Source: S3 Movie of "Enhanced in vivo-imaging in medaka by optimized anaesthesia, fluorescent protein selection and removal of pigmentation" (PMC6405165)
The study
The authors compare fluorescent proteins, ways of immobilising the fish, and CRISPR/Cas9 knockout of pigment genes, to find conditions suited to long imaging of living medaka (Oryzias latipes) embryos and young fish.

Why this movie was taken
It combines the three parts of the work in one fish. The embryo is a spooky double mutant (oca2 and pnp4a, genes for melanin and for light-reflecting iridophore pigment; leucophore genes, whose cells can autofluoresce, are not targeted). It was injected with mRNAs for α-Bungarotoxin (to immobilise it), eGFP (cell label) and H2A-mCherry (nuclei). Green is presumably eGFP and magenta H2A-mCherry; the colours are not stated, and white is where both channels are bright. Single panel: stitched maximum projections from a light-sheet microscope (MuVi-SPIM), dorsal view. Intensities in the matching figure were log-transformed, so brightness is not linear. One stack per hour, 48 frames, clock printed 0 to 47 h. No scale bar.

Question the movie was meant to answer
What can be seen in the embryo, particularly in its head region, over two days of imaging, and does its position or appearance change?

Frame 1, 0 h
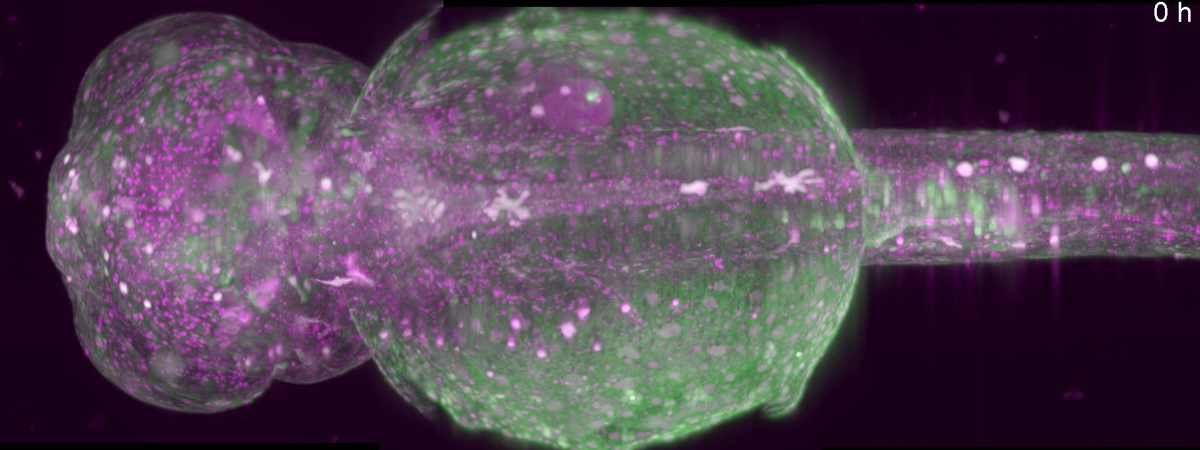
This is a living medaka embryo seen from above: head with two bulging eyes, trunk lying over the yolk, and tail extending behind. The yolk's surrounding syncytial layer normally passes nutrients to the embryo while brain, eyes and muscle mature. Injected α-Bungarotoxin should block acetylcholine receptors at neuromuscular junctions, preventing twitching without directly stopping development. Loss of oca2 and pnp4a removes most melanin and the reflective iridophore pigment, which would otherwise hide the eyes and brain. The experiment tests whether this paralysed, transparent fish stays in place and readable for two days on a finite supply of injected mRNA and its protein products.

At the start, the body plan is established and the tail lies straight, though one frame cannot demonstrate paralysis. H2A-mCherry marks densely packed nuclei across the head, and fine nuclei follow the trunk axis. Presumed eGFP is strongest over the yolk, perhaps because its surface layer retains more mRNA or protein than repeatedly dividing embryonic cells. The larger pale spots there may be yolk syncytial or covering-layer nuclei. A rounded body beside the trunk glows diffusely in the H2A-mCherry channel without resolved nuclei; liver, gall bladder or oil droplet are all possible. Cells along the dorsal midline shine in both channels, branched over hindbrain and trunk but already nearly round on the tail; their shape and position suggest autofluorescent leucophores, whose genes are intact. Some cells near the tail base retain bright eGFP; blur across the body axis hides their shape, so muscle is only one possibility.

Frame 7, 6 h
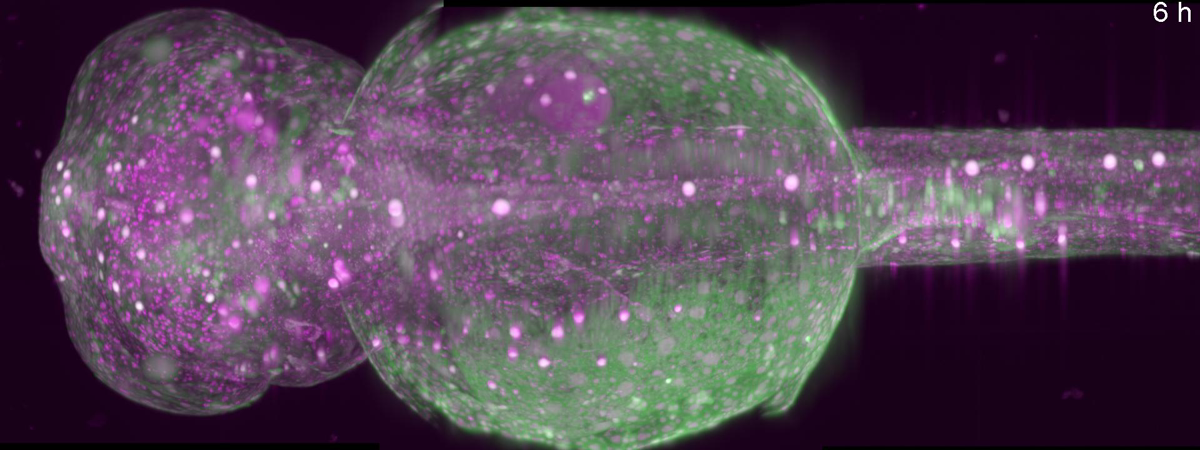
Leucophores over the hindbrain and trunk have pulled their pigment in to the cell centre. They were branched at 0 h, and by 1 h each is a compact, round spot in nearly the same place, the most spread ones covering less than a third of their former area; the tangle of arms over the hindbrain resolves into two touching cells. The large dorsal tail cells were nearly compact already. All stay that way through 6 h. Reversible pigment transport fits this better than migration or death: motors probably carried the leucosomes inward along microtubules, leaving arms that may persist unseen without pigment. This strengthens the leucophore identification. Elsewhere, potassium disperses medaka leucophore pigment, and melatonin compacts related killifish cells (PMC7593555), so altered nervous or hormonal tone, or illumination after mounting, could explain the switch; none is measured here. For imaging, less of the brain and spinal cord is now covered by their autofluorescence.

The trunk and tail remain straight, consistent with effective paralysis. The tail shifts backward only in the first two hours, and half of the head's forward shift comes in the first hour, so the embryo is probably settling in its mount. After that, trunk and hindbrain continue to slide slowly headward. The yolk surface keeps its strong eGFP.

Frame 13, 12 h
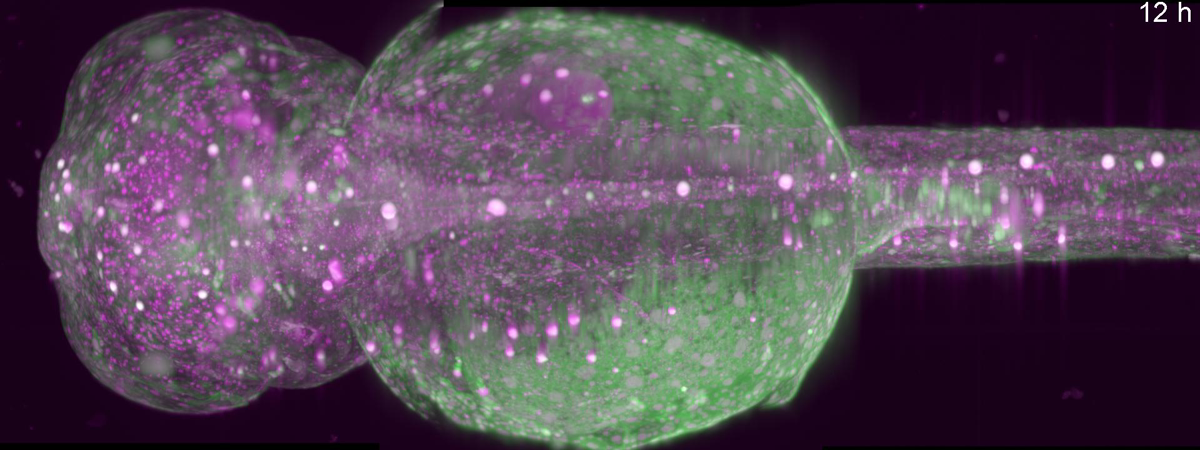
Hindbrain and trunk are sliding headward between a snout and tail tip that hardly move. The midline leucophores over the yolk move a little headward hour by hour, and hindbrain nuclei advance with the leucophores above them, so this is deep tissue moving and not skin alone. The distance from snout to the rearmost tail cell stays the same, which argues against whole-body growth. The gap widens where trunk meets tail, while the stretch from snout to hindbrain shortens. A slow change in head pitch or slight straightening of the axis would produce this. The paralysed body otherwise stays in register.

The leucophores remain compact, so their pigment has not redispersed. From about 9-10 h, a few smaller spots, bright in both channels, become clearer along the dorsal midline, between the large cells over the yolk as well as near the tail base. They may be younger leucophores accumulating pigment, or cells rotating into better view. The scattered bright cells over the yolk flank also creep slightly headward, probably carried with the surface rather than migrating singly.

Hindbrain nuclei stand out about as clearly as before, so no loss of H2A-mCherry is evident yet. eGFP still persists in the yolk surface and in the cells near the tail base.

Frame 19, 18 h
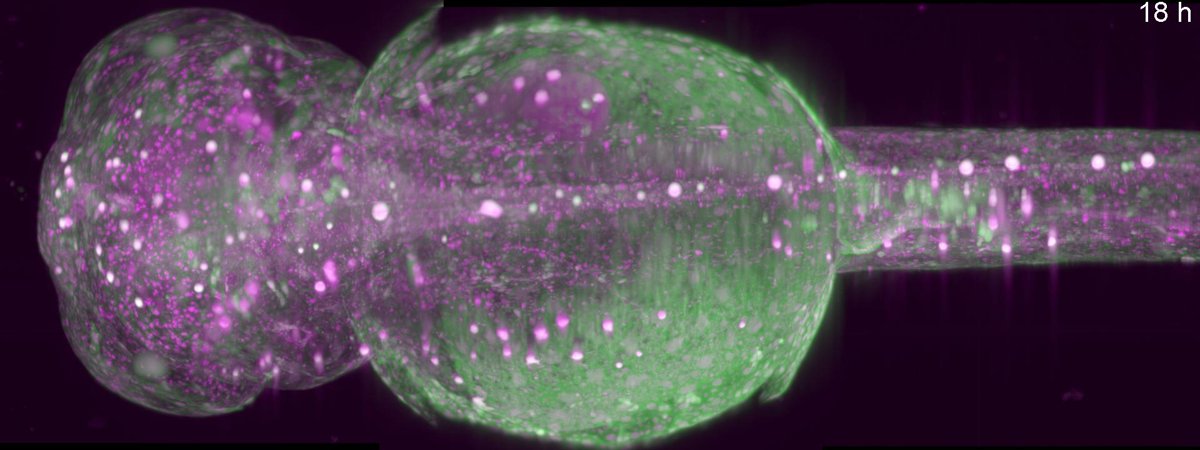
The yolk sac is shortening from its rear, perhaps because the syncytial layer is drawing down its contents to feed the embryo. The rear margin moves headward about twice as far as the leucophores above it, in uneven steps, notably at 13-14 h and again from 16 h. Change in yolk sac shape or tension is an alternative.

The leucophores of trunk and tail now shift headward together with their spacing largely preserved, and hindbrain nuclei go with them, while the front of the head barely moves. The stretch from snout to hindbrain therefore keeps shortening in this dorsal view. A slight change in head pitch, body curvature or tilt as the yolk recedes would explain it. The straight, unjerky posture still fits paralysis.

One small midline cell over the rear yolk approaches a large compact leucophore, mainly at 13-15 h, then keeps pace with it. Others hold their spacing, so this one probably migrated on its own, perhaps as a young leucophore.

H2A-mCherry nuclei in the trunk remain about as distinct as at 12 h. eGFP over the yolk has brightened since the start while head and tail have barely changed, so its surface layer may still be translating the injected mRNA; a clearer view of the yolk is an alternative.

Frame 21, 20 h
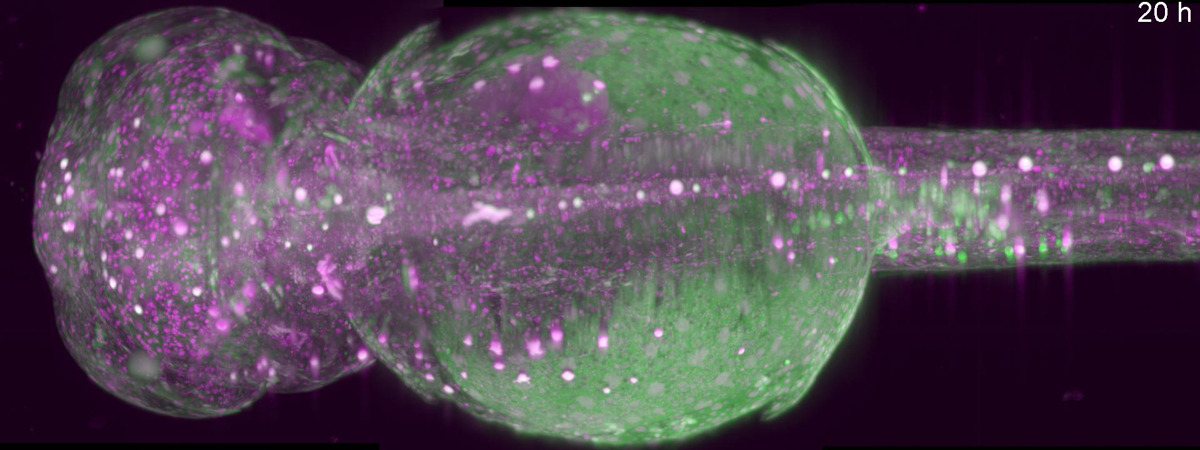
Between 19 and 20 h the yolk sac suddenly spreads. Its rear margin moves tailward, and the leucophores on both flanks move away from the midline. The tail moves backward too, while the head edges forward. Restored yolk content or growth is unlikely within an hour, so my 18 h reading of consumption now looks weak: that shortening was probably mostly reversible shape or posture. Relaxing tension in the yolk's surface layers is one candidate; the embryo settling or tilting is another. A brief movement as paralysis weakens cannot be excluded, although the body remains straight.

A few leucophores are sending pigment outward again. The one behind the hindbrain widens slightly at 19 h and is branched at 20 h, and another beside the hindbrain branches too. Flank cells become irregular, but most midline cells stay compact, suggesting local signalling or differing sensitivity rather than a uniform switch.

Small eGFP-bright spots appear around the tail base, probably exposed by the shift or displaced by movement between channel recordings.

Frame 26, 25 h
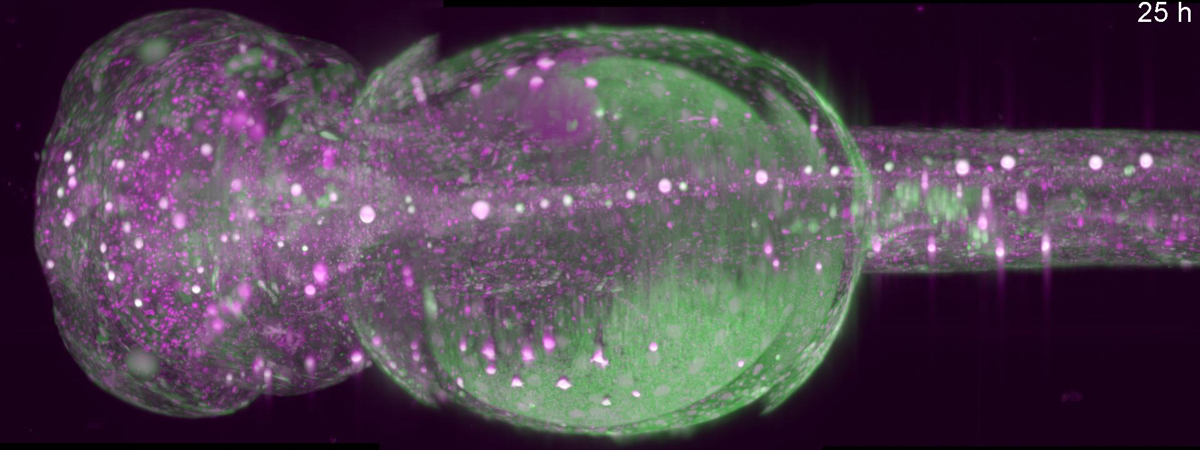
The yolk and its covering tissue are separating. From 21 h the eGFP-rich yolk mass acquires its own inner edge, and by 25 h it has drawn headward and inward from the outer skin, leaving a dim crescent at the rear. Pale nuclei in this rim belong to the covering layer, whereas larger patches stay with the yolk, probably as syncytial nuclei. The syncytial layer may be contracting, yolk may be shrinking, or fluid may be collecting beneath the skin; early oedema is possible. The 20 h spreading may therefore have begun this separation.

The branched leucophores behind and beside the hindbrain had compacted by 21 h, so dispersal was a brief, reversible pulse. One flank cell spreads slightly by 25 h.

Trunk and tail again creep headward steadily, most in the tail, while the head's front holds still. The extra eGFP spots at 20 h mostly vanish by 21 h, and at 23 h midline leucophores split between channels. Both suggest brief movement during recording, so paralysis may be incomplete, though passive settling remains possible.

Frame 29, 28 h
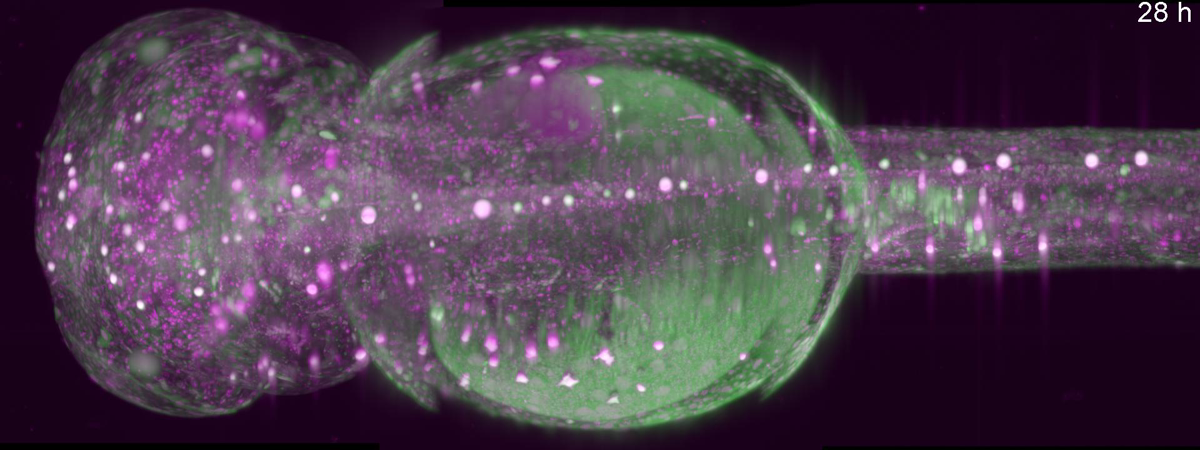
The yolk and the fluid around it are being redistributed inside the sac rather than simply separating further. On one rear flank the eGFP-rich yolk fills much of the gap at 27 h and stays there at 28 h. On the opposite flank and nearer the midline, the yolk edge is still withdrawing headward and the dark crescent widens slightly. Changing tension in the syncytial layer or a small tilt could shift the yolk toward one side. This weakens my suggestion of yolk consumption; oedema remains possible.

Leucophores on the flank that filled step slightly tailward at 26 h, while those on the other flank and the midline cells over the rear yolk hold still, so they probably ride on the deforming yolk covering. A few flank cells look more spread or angular, consistent with modest pigment dispersal; midline cells stay compact.

At 27 h the head's leucophores split between channels while those of trunk and tail do not, and by 28 h the head is realigned. The fish probably moved briefly while its head was being recorded. Incomplete paralysis is possible, but passive shifting would look the same.

Both labels dim together from 25 to 28 h, in the head as well as over the yolk. A loss shared by two unrelated proteins points to light or imaging rather than to dilution by cell division.

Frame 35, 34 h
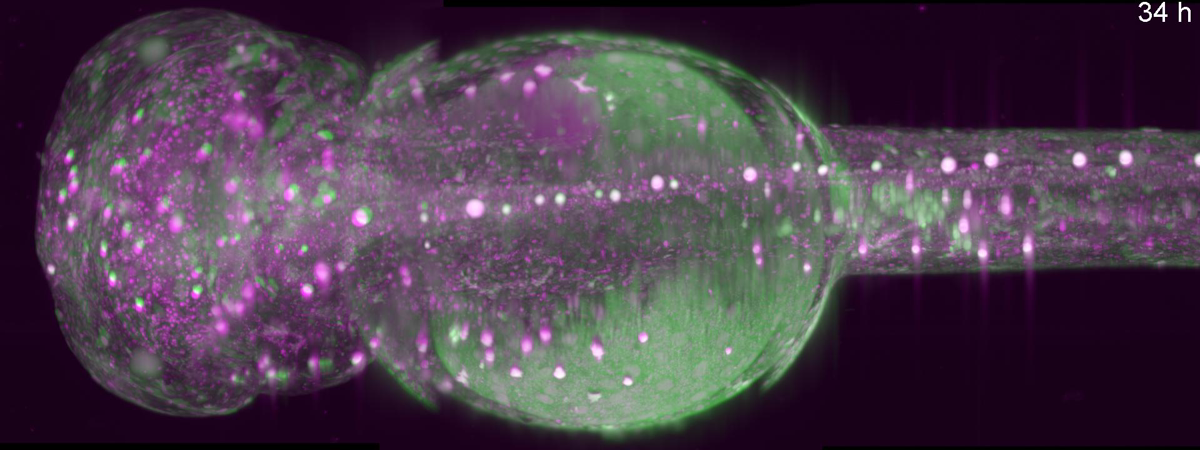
The yolk and its covering tissue are closing on each other. The covering's rear margin draws headward from 28 to 34 h, and on the flank with the wider gap the eGFP-rich yolk edge, after withdrawing until 29 h, turns and spreads back outward. The dark gap there falls to about half its width; nearer the midline the yolk edge stays nearly in place and the covering does most of the closing. Steadily worsening oedema would widen this space, so that reading weakens. The covering layer is probably tightening, or the enclosed fluid is moving elsewhere. Midline leucophores shift headward too, most in the tail, while the front of the head hardly moves; slight axial curvature or tilt remains plausible.

Leucophores keep responding individually. A cell on one flank extends pigment-filled arms from about 32 h and stays branched, whereas angular cells on the opposite flank round up, arguing against one body-wide hormonal switch.

The head's leucophores split between channels at 29-30 h, less at 32-33 h and again, clearly, at 34 h, but realign at 31 h. Recurrent small head movements fit incomplete paralysis, although passive shifting or imperfect alignment of the head's image tile could also explain them; trunk and tail remain straight.

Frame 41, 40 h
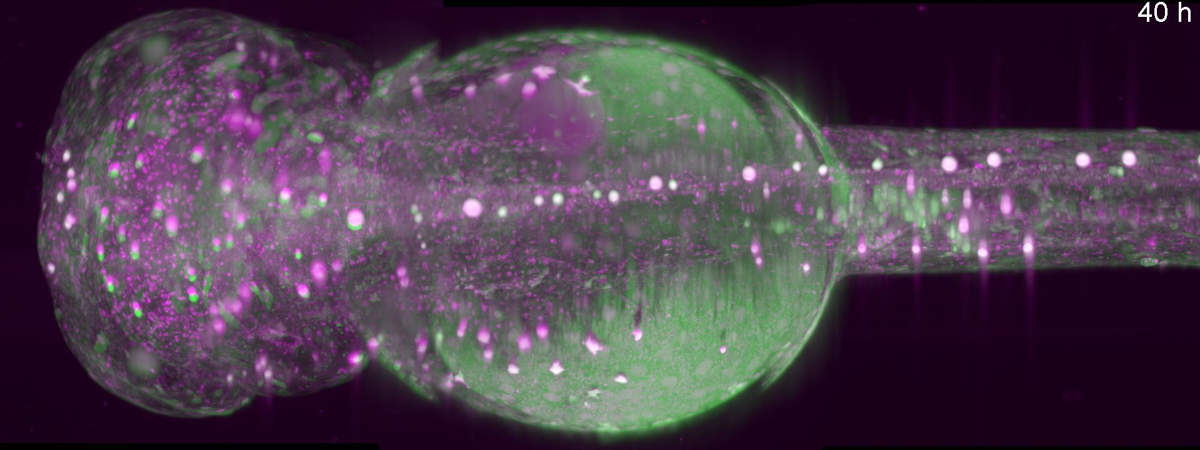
The yolk mass has settled outward against its covering tissue and then stalled. The outer margin stays almost still while the eGFP-rich edge creeps tailward, so the dark gap narrows until about 37 h; by 40 h it has reopened slightly. At 28-34 h the covering did most of the moving. This still argues against progressive oedema and fits fluid being redistributed within the sac, with small reversals.

A small eGFP-bright cell on one yolk flank migrates independently. It starts to the rear of the branched leucophore, moves headward and outward, fastest after 37 h, and lies against it by 40 h, while neighbouring nuclei hardly shift. A second, fainter cell beside it drifts away and comes back through 38 h. Such wandering suggests macrophages; young pigment cells are possible. The leucophore keeps its arms; on the opposite flank, several rounded cells become angular at 40 h, again suggesting modest, local pigment dispersal.

The head's leucophores realign at 35-37 h, split between channels at 38 h, realign at 39 h and split again at 40 h. Trunk leucophores lie slightly headward in the split hours, so small body shifts seem likelier than tile misalignment alone, though neither proves muscle activity.

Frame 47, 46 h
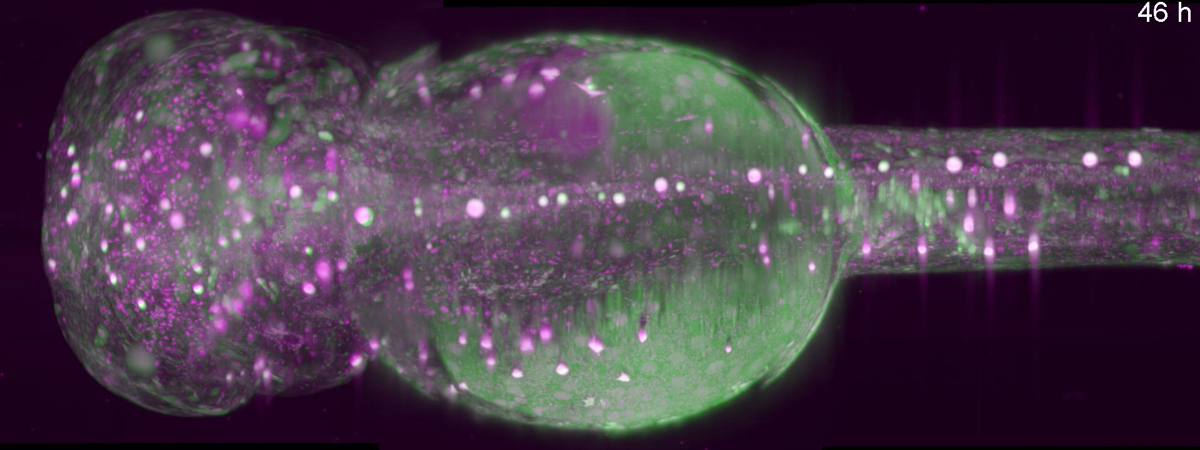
The paralysed embryo is shifting in small jumps. At 42 h leucophores over the yolk split slightly between channels, so the body moved while its middle was being recorded. By 43 h hindbrain, trunk and tail leucophores lie tailward together with little change in spacing, while the snout moves much less; the body slid or straightened rather than grew. At 44 h the head's leucophores split. At 45 h the leucophores over the yolk split widely: their H2A-mCherry-channel images lie headward by nearly a cell diameter, while the eGFP-channel images sit where the cells were at 44 h and are again at 46 h. The tail also lies headward at 45 h in both channels, then returns. Passive slipping would more likely leave a lasting offset, as at 43 h, so this reversal slightly strengthens weak muscle activity as the α-Bungarotoxin wanes. In zebrafish, embryos paralysed by its mRNA begin to recover movement from the third day (PMC4526548). Elastic rebound of the mounting could look the same.

The gap behind the yolk narrows a little further, again favouring redistributed or drained fluid over worsening oedema. Midline leucophores stay compact; the branched flank cell looks less spread and some opposite flank cells rounder, suggesting local pigment retraction. The small eGFP-bright cell stays beside the branched leucophore and changes sides, as a macrophage might.

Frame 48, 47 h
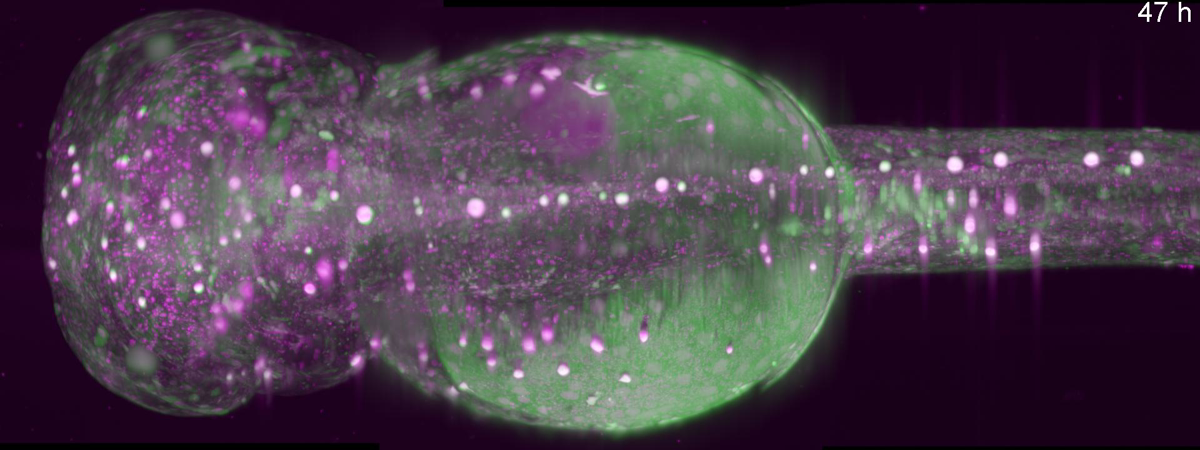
The yolk mass is settling quickly against its covering tissue, narrowing the rear gap more in this hour than in most. Several pale, probable syncytial nuclei on that flank slide tailward, while the overlying leucophores barely move. The yolk's syncytial layer is therefore probably expanding or shifting beneath the skin as enclosed fluid is displaced; some pale rim nuclei also shift, so the covering may be deforming too. This again argues against worsening oedema, but does not measure yolk use.

On the opposite flank, angular leucophores become rounder, consistent with pigment retraction, while midline cells stay compact.

Head, trunk and tail remain straight and nearly in place, without another jump. After two days, the head's nuclei are still readable and no dark or reflective pigment hides them, as expected for the double mutant. H2A-mCherry and eGFP persist, and paralysis has held posture well, though earlier jumps leave its completeness uncertain.

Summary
Inside this embryo, brain, eyes and muscle mature while the yolk syncytial layer normally supplies nutrients. α-Bungarotoxin should silence neuromuscular junctions, and the double mutation removes obscuring pigment. Body axis and organ layout are already set at 0 h, and the fish stays straight through 47 h.

The clearest early change is in the probable leucophores: those over hindbrain and trunk are branched at 0 h and compact by 1 h, consistent with inward pigment transport; the large dorsal tail cells start nearly compact. Some near the hindbrain briefly branch at 20 h, and flank cells later vary individually. Smaller midline cells become distinct from about 9-10 h.

The yolk sac shortens until 18 h, spreads at 19-20 h, and from 21 h its eGFP-rich mass separates from its covering. That gap is widest near 29 h, closes mostly by 37 h and nearly fully by 47 h, suggesting reversible changes in tension or fluid rather than measured yolk consumption.

Small jumps, especially at 42-45 h, interrupt slow drift. Both labels dim modestly together after about 25 h, but nuclei remain distinct.

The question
The movie answers this partly. Nuclei across the head, the bulging eyes with pale central bodies that are probably lenses, and scattered leucophores can be seen without dark or reflective pigment at 0, 18, 25, 40 and 47 h. The snout stays within a few hundredths of a head width, forward until about 20 h, then back. Behind it, hindbrain nuclei and leucophores slide headward by about an eighth of a head width over 40 h, so the head shortens in this view; a change of pitch is likelier than real shrinkage. Its clearest change in appearance is leucophore compaction by 1 h. Channel splitting in the head at 27, 29-30, 32-34, 38, 40-41 and 44 h shows small, repeated shifts during recording, but cannot separate twitching from slipping or imperfect alignment. Brain growth and cell divisions cannot be followed reliably in hourly projections. Without control fish, the benefit of each treatment cannot be assigned.

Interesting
1. Leucophores compact nearly together by 1 h, but later respond individually; one flank cell stays branched from about 32 h to at least 40 h. A shared trigger, such as light or adrenergic tone, may be followed by local control. Compaction is certain, its cause is not. Vary illumination, apply adrenergic agonists and blockers, and label microtubules.

2. The yolk mass withdraws from its covering from 21 h, and the gap largely closes by 47 h. Syncytial-layer contraction or temporary fluid accumulation could explain it. I am confident of the gap, but not of the mechanism. Measure yolk volume in the original stacks, label actomyosin, trace the fluid, and compare embryos without toxin or with less light.

3. Small double-bright cells appear between large midline leucophores, clear at 18 h and retained at 47 h; one approached a large neighbour by 15 h. They could be young leucophores spacing themselves, though better visibility is possible. Confidence is moderate. A leucophore-lineage reporter, faster tracking and ablation of a neighbour would test this.

